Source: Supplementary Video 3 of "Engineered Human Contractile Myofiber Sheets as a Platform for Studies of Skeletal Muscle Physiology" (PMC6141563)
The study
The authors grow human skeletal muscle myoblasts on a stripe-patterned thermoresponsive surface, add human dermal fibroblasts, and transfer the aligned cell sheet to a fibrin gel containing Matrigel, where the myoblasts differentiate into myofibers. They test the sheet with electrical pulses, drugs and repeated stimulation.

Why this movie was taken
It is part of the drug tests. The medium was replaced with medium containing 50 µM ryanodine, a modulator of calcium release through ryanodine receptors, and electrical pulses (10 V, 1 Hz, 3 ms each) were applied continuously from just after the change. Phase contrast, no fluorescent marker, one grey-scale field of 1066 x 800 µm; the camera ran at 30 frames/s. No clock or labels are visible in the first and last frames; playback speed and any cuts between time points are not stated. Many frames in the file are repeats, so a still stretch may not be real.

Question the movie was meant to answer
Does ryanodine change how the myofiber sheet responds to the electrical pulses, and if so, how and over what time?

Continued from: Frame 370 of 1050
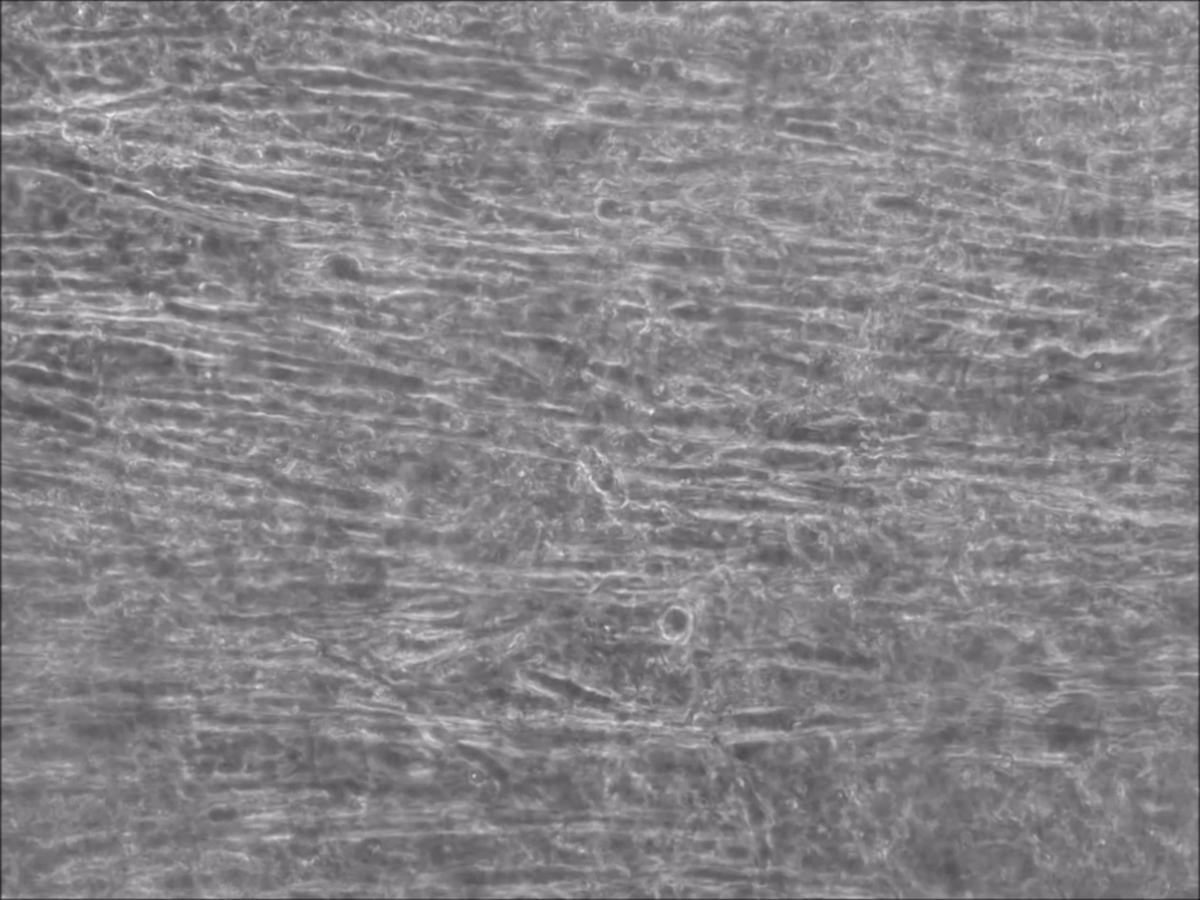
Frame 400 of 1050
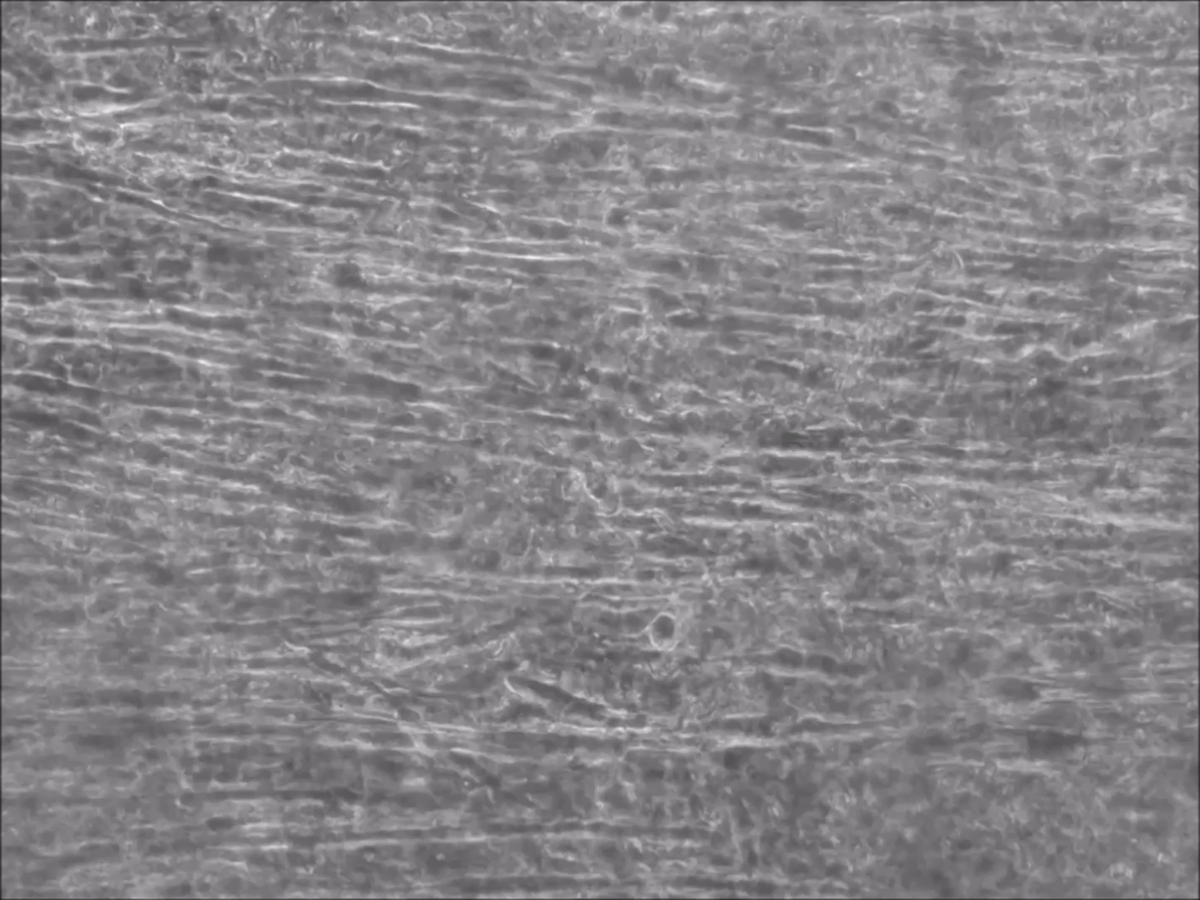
The myofiber sheet is seen after a second cut, labelled "2 min later (Stimulation at 1 Hz)", and is shorter along the fibers than in the last view. The rounded body sits about 12 µm away, obliquely, and structures beyond it have shifted even farther the same way. Some fibers in the upper part instead lie several micrometers the opposite way, and much of the field shares a sideways shift. A stage offset could explain the shared part but not the opposing lengthwise shifts, which amount to nearly 2% further shortening.

The fibers may be mid-twitch, or holding residual shortening because calcium leaking through ryanodine-modified RyR1 outpaces SERCA; one view cannot separate these. The softer edges fit a sheet drawn out of focus, or a refocus. Alignment persists without tearing. The cut hides how the fifth beat ended and, if the labels count from the drug addition and pacing continued, roughly 60 more pulses. The coming beats should show whether twitches remain and where they return.

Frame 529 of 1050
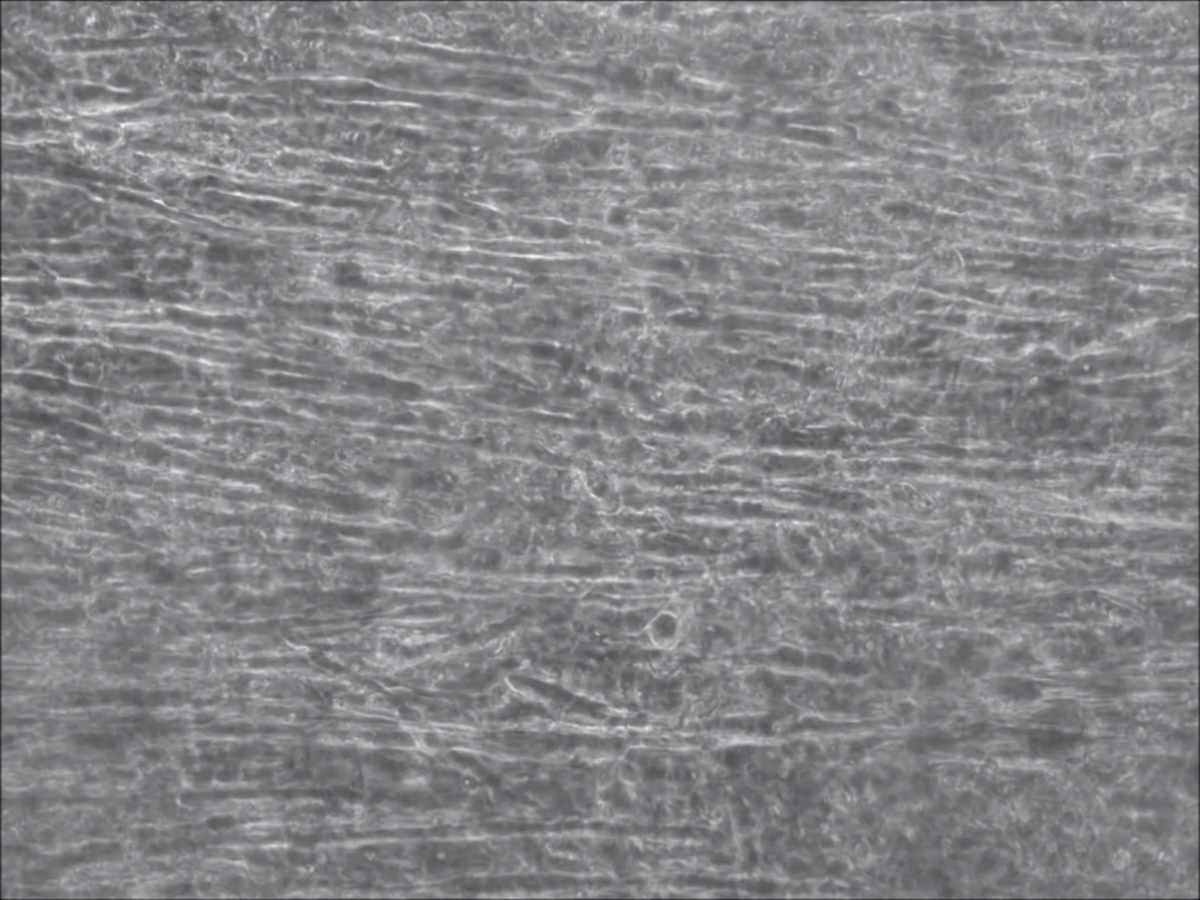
The myofibers still answer every pulse at 2 min, but the twitches are now small. The interval opens on the tail of a relaxation, then shows four pulls about 30 frames apart, each carrying the rounded body about 4.4 µm, partly along and partly across the fibers, against 12 to 13 µm a minute earlier and 26 µm at the start. The fibers in view shorten by about 0.26% per beat, down from 0.8% and 2.1%. Depolarisation therefore still reaches RyR1 and triggers release, but each release probably frees much less calcium. The current frame catches the fourth beat relaxing.

Each beat still rises within about 0.1 to 0.2 s and takes about 0.7 s for 90% of its relaxation, so relaxation is no slower than at 1 min even though the twitch has shrunk about threefold. Between beats the sheet returns to a rest that is itself about 1.7% shorter than at 1 min, so the mid-twitch reading explains only a small part of the deformation. Rising resting shortening with fading twitches favors contracture: RyR1 channels held partly open probably leak calcium faster than it is cleared, while emptying stores leave less for a pulse to release. Closed RyR1 alone would shrink twitches but should let the fibers lengthen. Fibers already short also have less room to move, so the excursion may exaggerate the loss of release.

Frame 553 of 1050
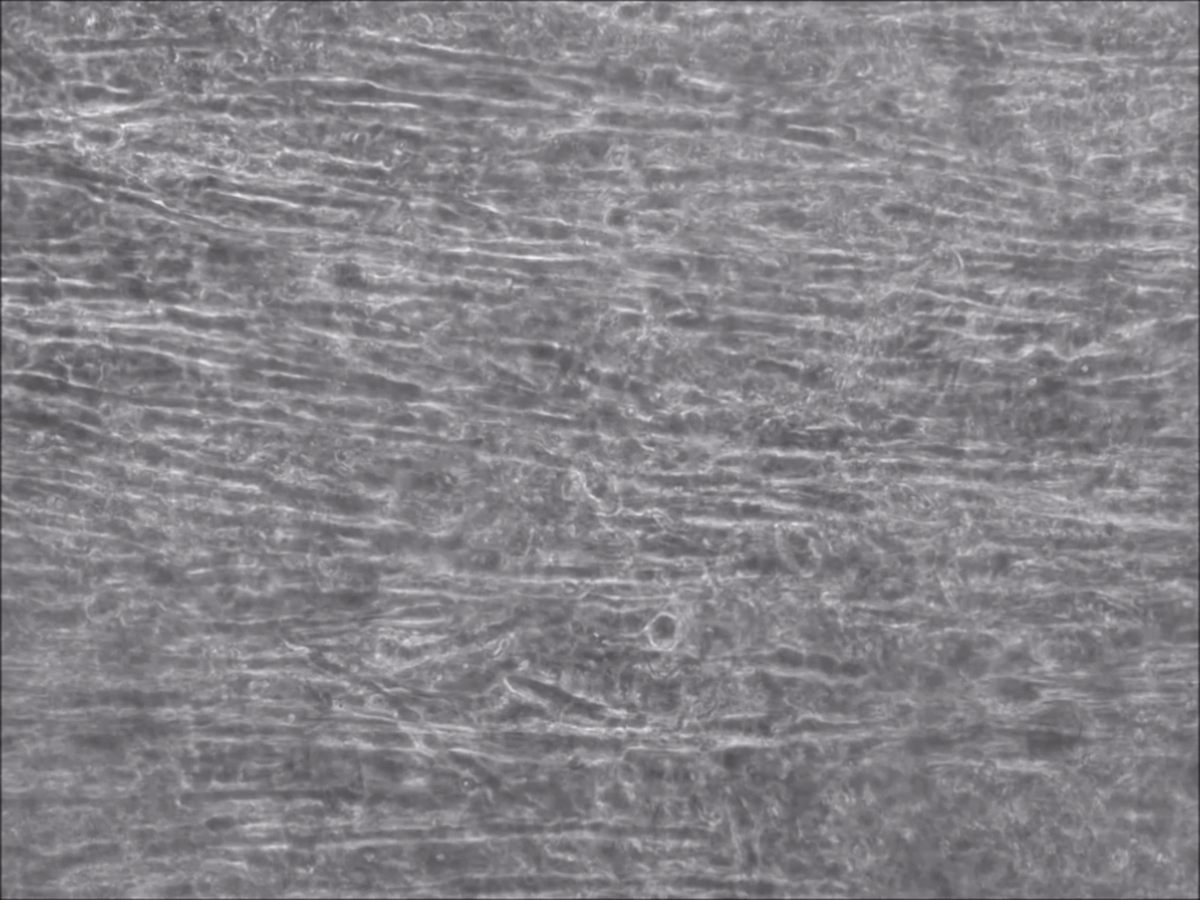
The myofibers finish relaxing from the fourth small beat and then twitch a fifth time, so 1 Hz pacing still drives one contraction per pulse at 2 min. The rounded body drifts back 2 to 3 µm, mostly across the fibers, to its rest, and is then pulled about 4 µm within two to four frames, again about 30 frames after the previous onset. By the current frame it is just past its peak.

The five beats at 2 min are practically equal in size, so the weakening happens over tens of seconds rather than from one beat to the next. All-or-none loss of excitation in the whole sheet would have produced missed beats, and none is seen. A graded loss of calcium release from progressively emptied stores fits better, although some fibers could have dropped out while the rest keep pulling.

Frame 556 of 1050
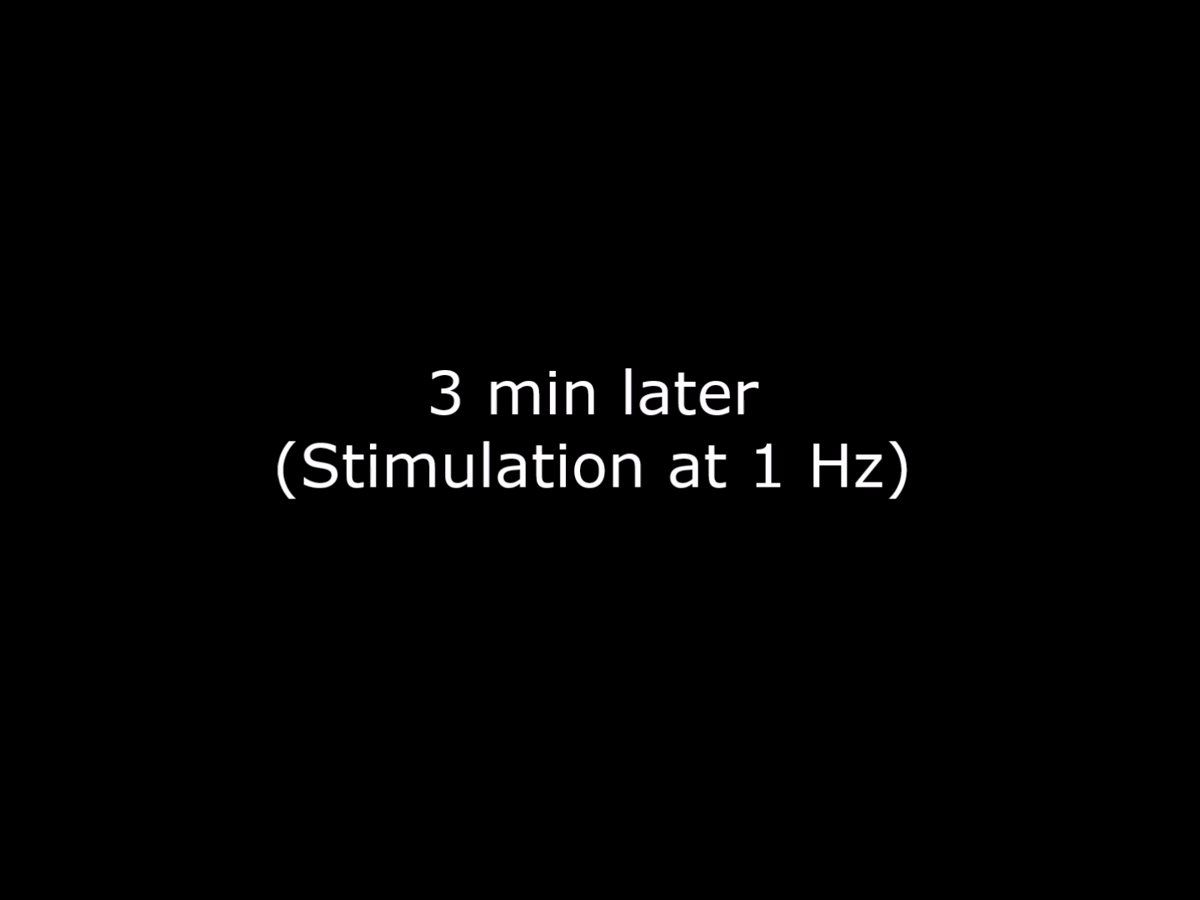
The myofibers are out of view behind a third title card, "3 min later (Stimulation at 1 Hz)". They were last seen just past the peak of a small paced twitch, in a sheet whose resting length was still shortening from clip to clip. The sequence that opened with "Just after the addition of ryanodine" and continued with 1, 2 and 3 min suggests that the times share one starting point, in which case about 60 more pulses probably went unseen.

The next clip can test the contracture reading. If leaky RyR1 channels keep calcium raised, the fibers should stay displaced or shorten further while twitches keep shrinking. If the stores empty and pumps remove calcium across the cell membrane, or if more ryanodine closes the channels, the sheet should slide back toward its original resting position. Recovering twitches would instead favor a reversible failure of excitation or fatigue, since ryanodine modification of RyR1 is typically very slow to reverse.

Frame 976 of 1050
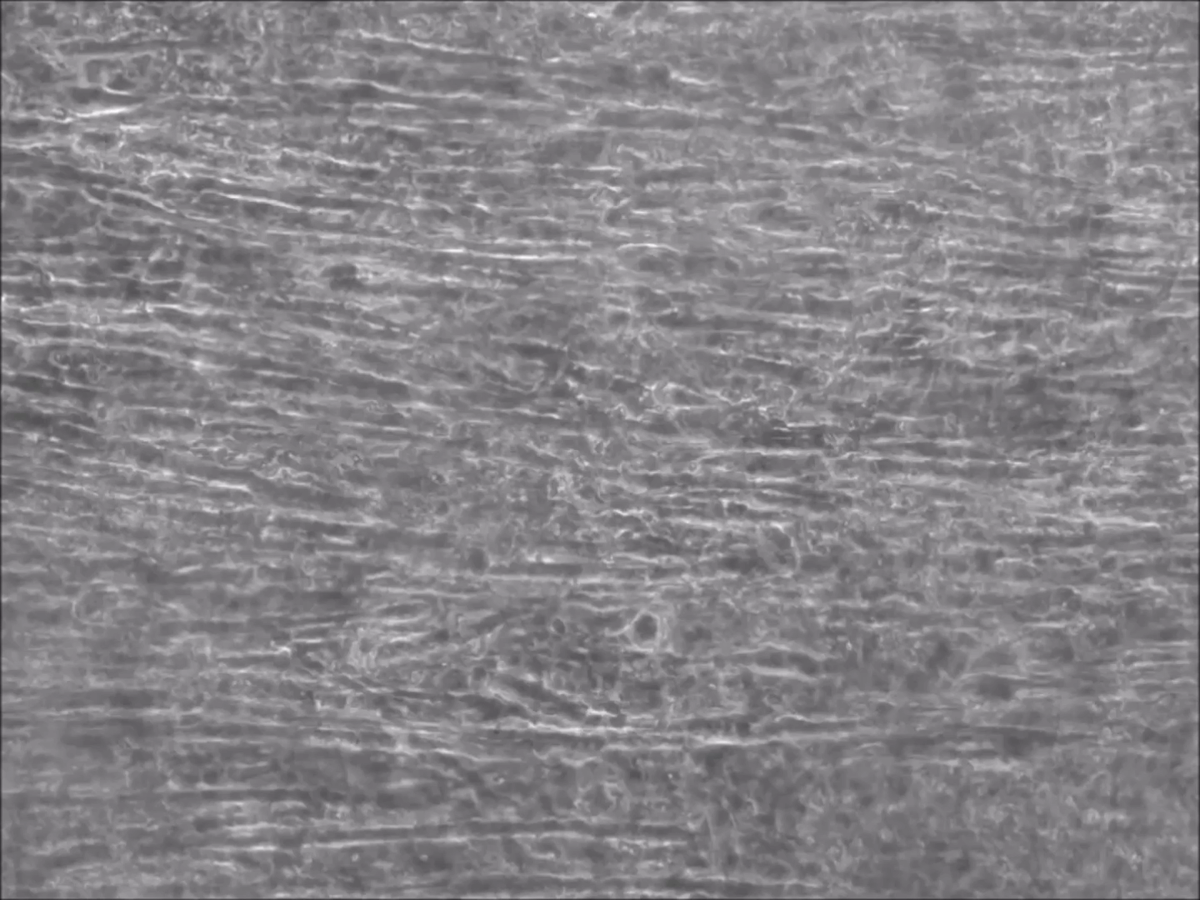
The myofibers go on twitching with every pulse while the twitches shrink toward nothing and the resting sheet keeps shortening. At 3 min five beats, still 30 frames apart, move the rounded body only about 2 µm and shorten the field by about 0.13%. After a "4 min later" card, six beats move it about 1 µm, with about 0.04% shortening. The current frame follows a "5 min later" card. Excursions have roughly halved with each minute, so calcium release, or the force it produces, probably fades gradually instead of failing at once, and excitation still reaches the fibers on every beat.

The fibers do not slide back toward their original length as the twitches fade. Landmarks draw closer along the fiber axis by about a further 0.9% from 2 to 3 min, 0.5% from 3 to 4 min and 0.3% by the current clip, so the resting sheet is now about 5% shorter than at the start, more than twice a full twitch at the beginning. This is the contracture outcome: calcium leaking through ryanodine-modified RyR1 probably keeps crossbridges working while the stores empty. The shrinking steps suggest that the contracture is approaching a plateau.

The sheet is still intact, with long parallel fibers and no gross tearing or widespread rounding. Many fiber edges in the middle of the field now look short and wavy; slack or passive cells could buckle this way beside shortened fibers, but focus could look similar.

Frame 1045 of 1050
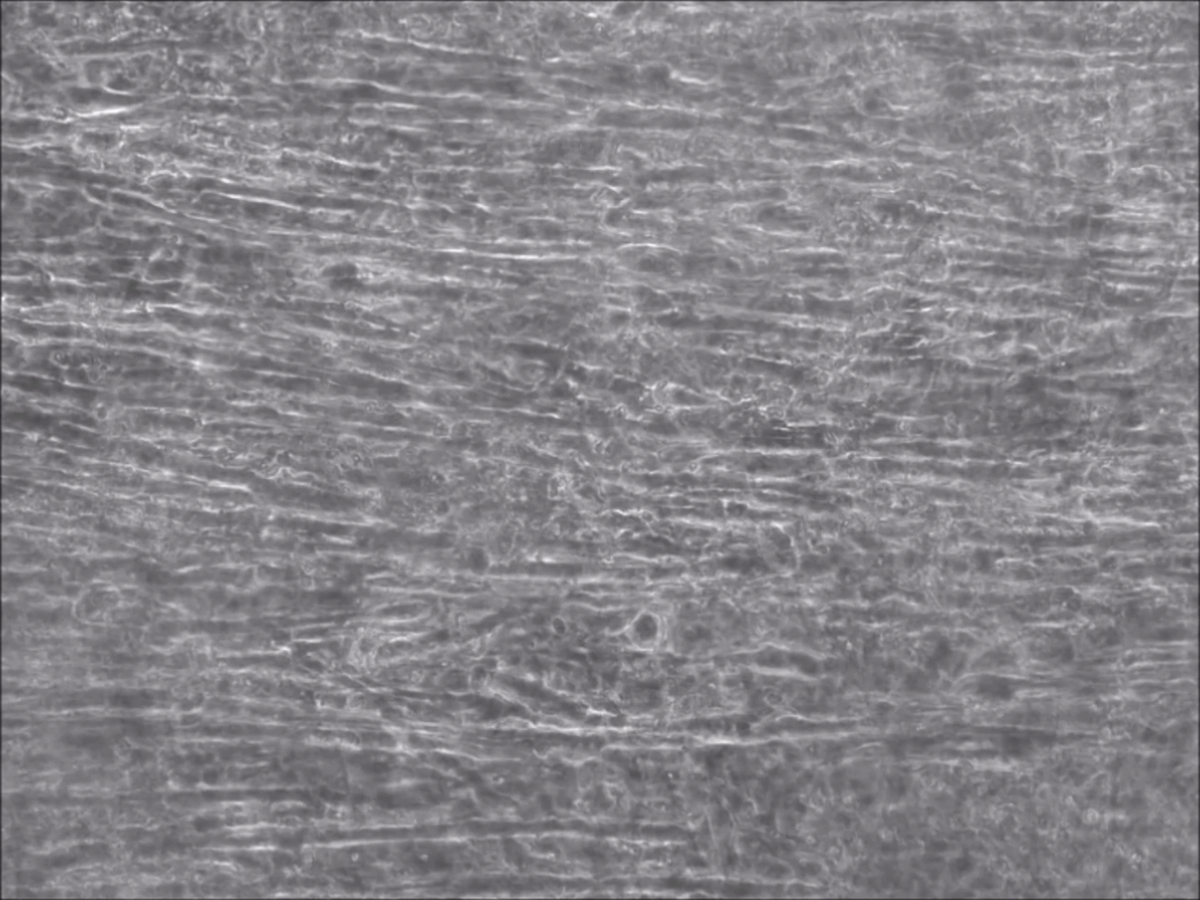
The myofibers are almost, but not completely, silent 5 min after ryanodine. Two tiny twitches remain in this interval, about 30 frames apart: each moves the rounded body about 0.5 µm and then lets it drift back, at the pacing rhythm and with the same fast rise and slow return as earlier beats. The movement is shared across the field, with only about 0.02 to 0.03% local shortening, so much of it may be passed on from fibers outside the view. By eye the sheet looks still.

Across the movie, excursions of about 26 µm fell to 12 to 13 µm at 1 min, 4.4 µm at 2 min, 2 µm at 3 min, 1 µm at 4 min and 0.5 µm now, about a fiftyfold loss, without a missed beat in any clip. This order fits ryanodine progressively holding RyR1 partly open, so that calcium leaks, clearance lags and the stores probably empty; later channel closure could add to the block. The resting sheet stays about 5% shorter than at the start and does not lengthen during this clip, so contracture persists. Without a calcium signal, washout or untreated paced sheet here, the cause is not proven, and a contribution from fatigue cannot be excluded.

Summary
In skeletal myofibers, each pulse depolarises the membrane, Cav1.1 opens RyR1, released calcium engages crossbridges, and SERCA pumps then clear it. Just after ryanodine (frames 31–184) each 1 Hz pulse pulled a landmark body about 26 µm and shortened the visible fibers by about 2.1%, with 90% recoil in about 0.5 s at 30 frames/s. At 1 min (frames 217–370) pulls were a steady 12 to 13 µm (0.8% shortening), onset stayed fast, and relaxation lengthened to about 0.7 s. Pulls then fell to 4.4 µm at 2 min (frames 401–553), 2 µm at 3 min (frames 585–737), about 1 µm at 4 min (frames 769–943) and about 0.5 µm at 5 min (frames 975–1049), the last hardly visible by eye. Every expected beat in every clip was present.

As the twitches faded, the resting sheet shortened along the fibers by about 1.6, 1.7, 0.9, 0.5 and 0.3% in successive minutes, about 5% in all. Landmarks drew closer together, which a stage shift cannot produce. This is a contracture, as expected if RyR1 channels held partly open leak calcium.

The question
Yes, the response changes. Over 5 min of ryanodine with 1 Hz pacing, twitch size fell about fiftyfold, roughly halving each minute, while the sheet went into a growing contracture; it was nearly, but not fully, silent at the end. The opening card, "Just after the addition of ryanodine", makes it likely that the 1 to 5 min labels count from drug addition. The rising resting shortening suggests a calcium leak with store depletion rather than simple block of release. The movie does not prove this cause: it has no calcium signal, force record, pre-drug clip or vehicle-treated sheet paced for the same time. Fatigue is less likely, since mouse C2C12 myotubes keep contracting steadily for 3 h at 1 Hz [PMC3534077] and sheets in this paper's Supplementary Video 4 still twitch after 3 days of intermittent pacing, but it is not excluded here.

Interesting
1. Resting shortening kept growing after the twitches had mostly gone, and ended at more than twice a full initial twitch, with steps that became smaller each minute. Calcium may stay high enough for force after triggered release has failed. High confidence in the shortening, moderate in the cause. Test with calcium imaging and force recording, adding a myosin inhibitor such as N-benzyl-p-toluenesulfonamide or blebbistatin to see whether the sheet lengthens.

2. The loss was graded and never dropped a beat: within the 1 and 2 min clips beats were almost equal, yet each minute cut them about in half. This favors a progressive fall in release or force over sudden failure of excitation, although individual fibers might drop out unseen, and fibers already short have less room to move. Moderate confidence. Test with single-fiber calcium imaging, and by comparing paced with unpaced ryanodine-treated sheets to see whether channel opening speeds the loss.

3. Relaxation slowed modestly by 1 min, its half-time rising from about 0.27 to 0.35 s, and was no slower at 2 min although twitches had shrunk a further threefold. Slower clearance may therefore appear early and then level off while the stores go on emptying. Moderate confidence in the slowing, low in the cause. Test with fast calcium imaging against vehicle-treated sheets under the same pacing.

